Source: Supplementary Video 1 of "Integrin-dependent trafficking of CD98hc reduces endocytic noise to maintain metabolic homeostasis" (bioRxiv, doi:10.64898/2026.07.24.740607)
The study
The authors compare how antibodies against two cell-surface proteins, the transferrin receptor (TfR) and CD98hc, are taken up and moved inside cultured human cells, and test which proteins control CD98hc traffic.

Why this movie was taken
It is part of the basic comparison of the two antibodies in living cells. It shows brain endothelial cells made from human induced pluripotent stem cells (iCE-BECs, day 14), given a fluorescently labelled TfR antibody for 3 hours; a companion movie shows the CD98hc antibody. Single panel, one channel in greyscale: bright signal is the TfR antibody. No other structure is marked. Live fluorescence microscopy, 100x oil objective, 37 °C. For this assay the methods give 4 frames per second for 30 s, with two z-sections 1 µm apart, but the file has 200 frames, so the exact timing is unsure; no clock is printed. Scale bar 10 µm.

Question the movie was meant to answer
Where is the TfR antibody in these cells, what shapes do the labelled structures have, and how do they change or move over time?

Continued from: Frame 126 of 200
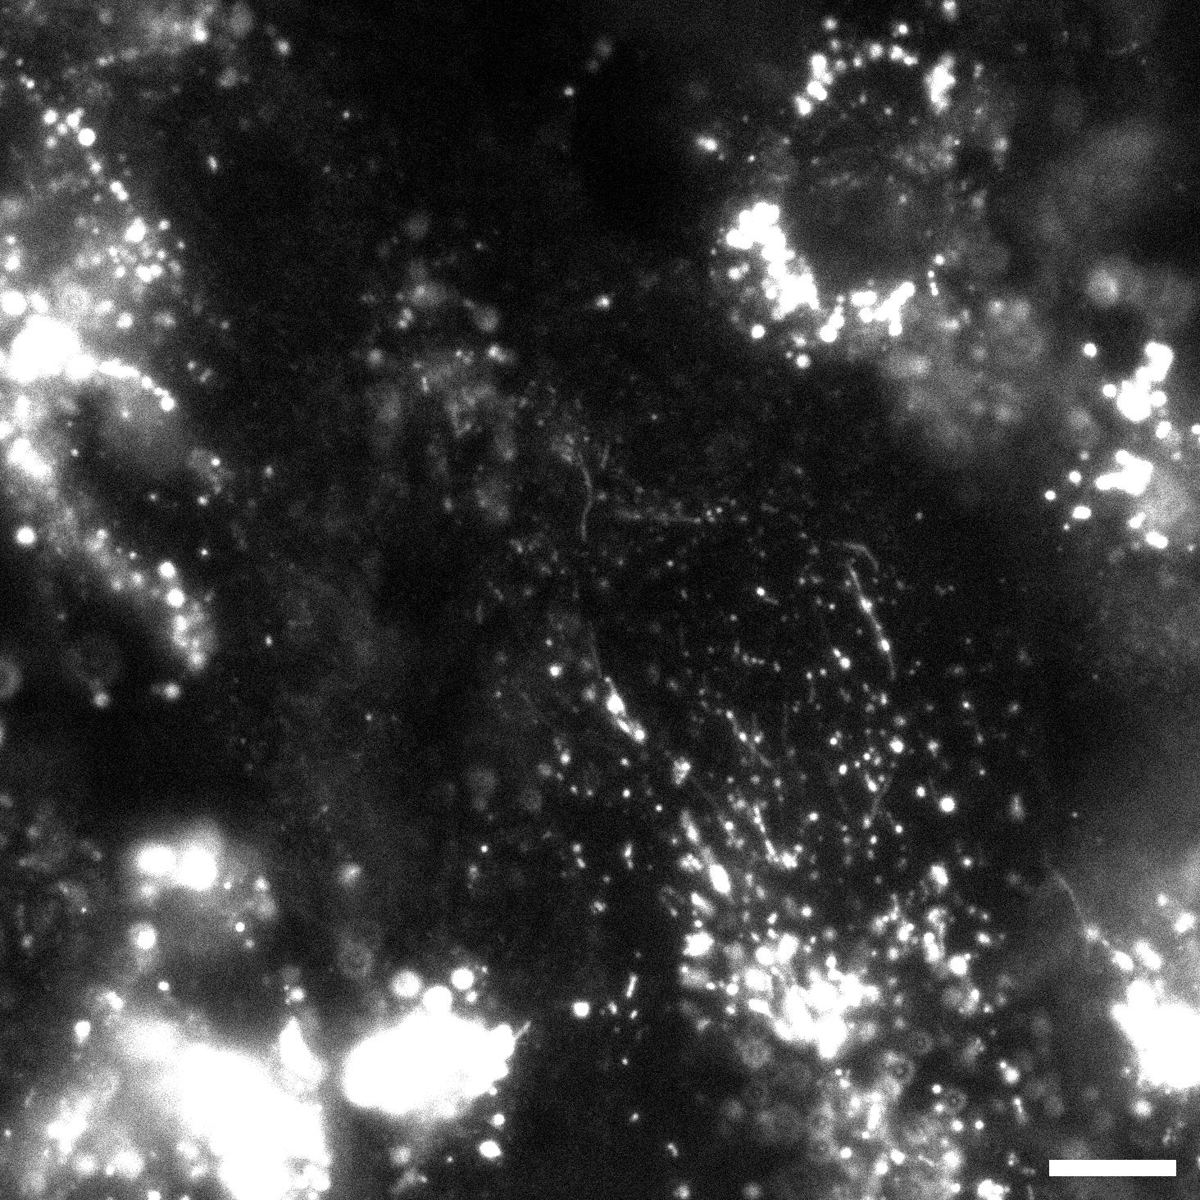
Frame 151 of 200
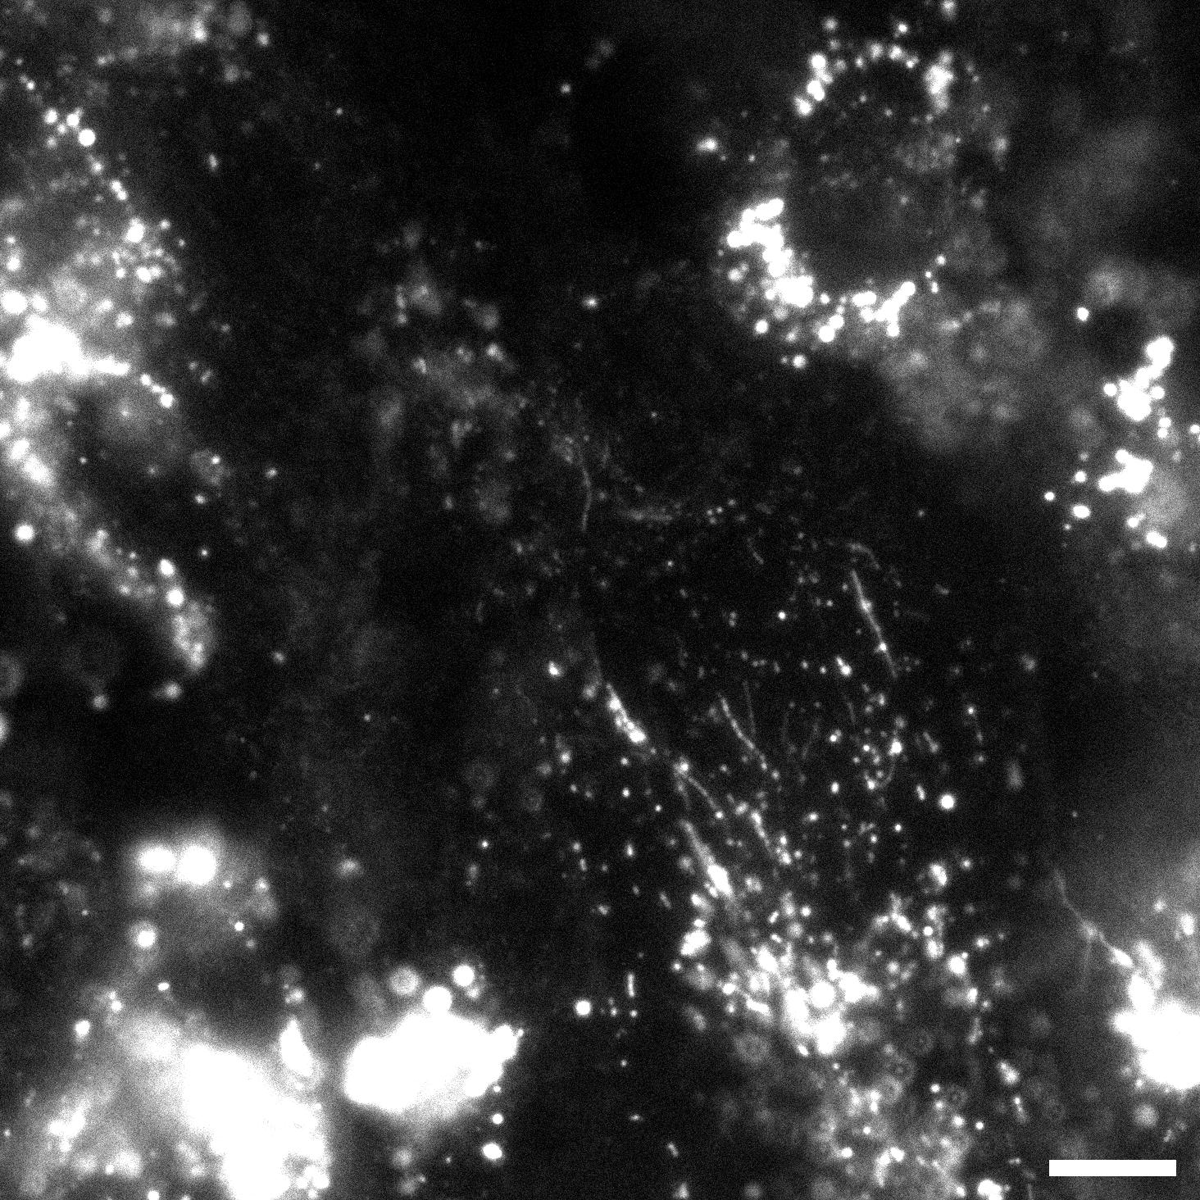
The endothelial cells put more of their antibody-loaded membrane into fine tubules just outside the dense pool, where beaded strings had been. One string becomes a smooth, nearly continuous tubule of about 6 µm, and a curved tubule of 4–5 µm sharpens beside a bright vesicle. Faint parallel threads also emerge nearby. Motors probably pull this membrane out along neighbouring microtubules, although a small focus shift could reveal tubules already there.

Elsewhere changes are smaller. The horizontal tubule farther out loses about 2 µm, while the thin outward thread of the thick left tubule and the curved segment by the right-hand tubule both persist. Such tubules can therefore hold their shape while others nearby remodel. The thick tubule spreads its swollen middle lengthwise, so membrane is redistributing within it. In the neighbouring cell, a faint side process at a bead of the pool's tubule becomes clear and reaches 3–4 µm, either a branch or a crossing tubule.

One round vesicle travels about 2.5 µm steadily inward, while the large pools remain in place.

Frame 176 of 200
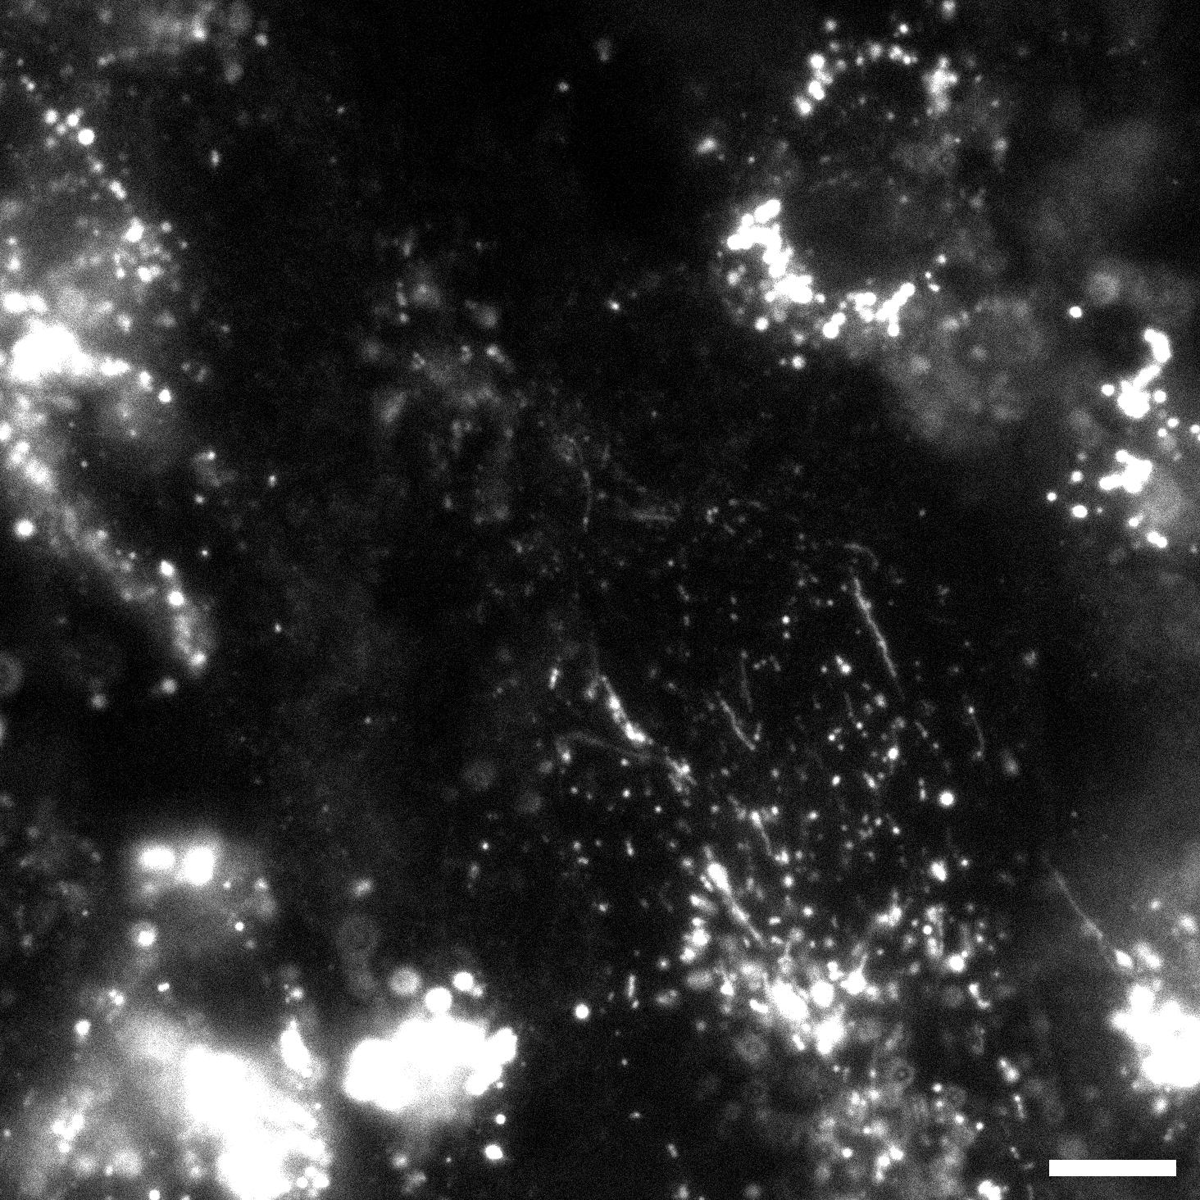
The endothelial cells keep exchanging antibody-loaded membrane between smooth, beaded and withdrawn forms. The right-hand tubule becomes more even as its two swellings lose much of their extra brightness, and it gains about 1–2 µm at its inner end. Evening out along with lengthening fits motors pulling the membrane taut, and it further supports reversible beading.

Near the dense pool, a tubule with a swelling at its inner end loses its outer tail and gains a tail of about 6 µm toward the pool, while the swelling barely moves. The cell probably feeds membrane through this stationary body, switching the side under pull. At the bright spot beyond it, a fine, curved sideways process of roughly 10 µm is already clear by about frame 154, before the curved tubule on the pool side draws back into the same spot between about frames 157 and 170. One body may be gaining membrane on one side as it withdraws the other, though the process could be a separate tubule crossing there.

In the neighbouring cell, the side process disappears and its parent tubule smooths, so this was also a transient branch or crossing. The large pools stay put.

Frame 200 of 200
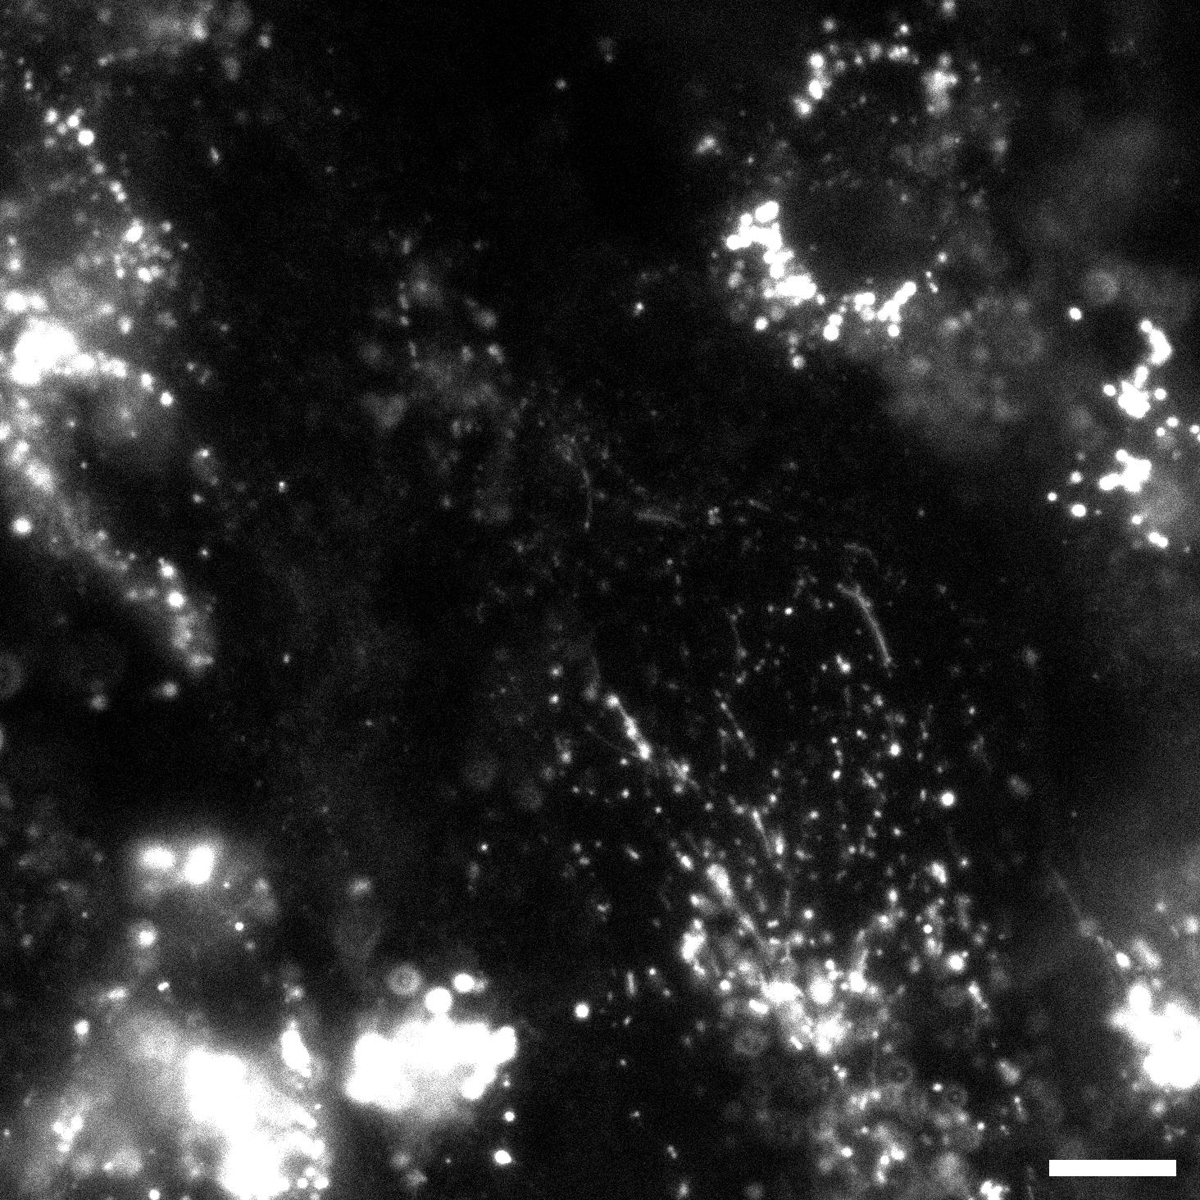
The endothelial cells let several antibody-loaded tubules draw back or bead, probably as pulling forces ease. The right-hand tubule draws in its inner end by about 2.5 µm and becomes gently curved and almost even in brightness, while its width hardly changes. At its outer end it forks, gaining a short arm of about 1.5 µm that reaches a small vesicle, so part of its membrane may be shifting there. Shortening with loss of straightness suggests recoil after a motor lets go, the reverse of its earlier taut state. The thick left tubule draws in its outer tip and gathers into a row of joined beads. The fine sideways process near its inner end shortens to about half its length. In the neighbouring cell, the pool's tubule breaks into small puncta between a stationary bead and the pool and dims farther out, though bleaching or slight defocus could add to this.

Movement continues: a short fine tubule slides about 3.5 µm outward, and a brighter short segment follows it for nearly 5 µm, while the large pools stay put. Over the movie, these cells hold their brightest TfR antibody in nearly immobile clusters, while a smaller, dynamic fraction occupies tubules that slide both ways, stretch, bead and recoil. Whether any antibody is recycled, degraded or carried across the cell remains unresolved here.

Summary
These brain endothelial cells had taken up TfR antibody for 3 hours. Their brightest signal sits in dense, nearly immobile clusters, some partly ringing a probable nucleus, which could be recycling or late endosomes. A smaller share sits in scattered vesicles and thin tubules, best seen in one flat region. There, tubules probably move under motor pull along unmarked microtubules. Between frames 1 and 26 one short tubule glided about 6 µm toward the pool while a second slid about 3.5 µm outward to meet it; by frame 51 they had slid apart. Both ran inward by frame 101, then paused by frame 126. A fine tubule slid the other way, into a dim vesicle cluster, by frame 126. The right-hand tubule persisted throughout: its lower thread let go and recoiled at about frames 28–37, its beads strengthened and weakened, and it ended shorter, curved and forked at frame 200. Two hundred frames would last about 50 s at 4 frames per second, but the timing is unsure. The whole field dims heavily, probably through bleaching, so the clusters' clearer resolution later need not mean that they dispersed.

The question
The movie answers this partly. It clearly shows where the antibody is and in what shapes: bright clusters in cell bodies, round vesicles up to about a micrometre or more, and tubules of roughly 3–11 µm, some beaded or swollen (frames 1, 51 and 101). About 84% of the tracked bright spots shift less than 0.5 µm in 25 frames and only 6–7% shift more than 1 µm, whereas tubules slide both ways, lengthen, shorten and bead (frames 1–126), and the right-hand one finally shortens and curves (frame 200). In the companion movie, CD98hc antibody sits in small round vesicles and also traces what look like cell edges, with far fewer saturated clusters; its spots are mostly slow too (about 76% under 0.5 µm). One movie of each cannot establish a difference. This movie does not identify the compartments, because only the antibody is marked, and saturated clusters prevent weighing them against any diffuse surface signal. It does not establish exact speeds, membrane scission, return to the surface, degradation or transcytosis.

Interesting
First, the right-hand tubule's two swellings stay in place from frame 51 to 176, but they stand out more from the thread at 126 than at 101, and less again by 176. Tension may fall and rise, or antibody cargo may bunch and spread. The swellings are saturated for much of this time, so I am fairly sure of the direction of change, not its size, and unsure of the cause. Its recoil near frame 30 suggests tension. Faster three-dimensional imaging with a membrane marker and dynamin or dynein inhibition could separate these.

Second, short tubules slide lengthwise both ways, pause and restart (frames 1–126), suggesting opposing motors, as known for endosomes elsewhere (PMC9845747). The motion is convincing; the motors are a guess. Labelled microtubules and acute dynein or kinesin inhibition would test it.

Third, tubules are conspicuous in one thin region, while other cells show mostly clusters and vesicles. Sorting tubules have been seen in the same cell type fed fluorescent transferrin for 3 hours (PMC12447338), so tubules need not be made by the antibody. Cells may differ in recycling or polarity, but height, focus and glare could hide tubules, so confidence is low. Full z-stacks of many cells with Rab11, EHD1 and LAMP1, comparing the antibody with labelled transferrin, would help.

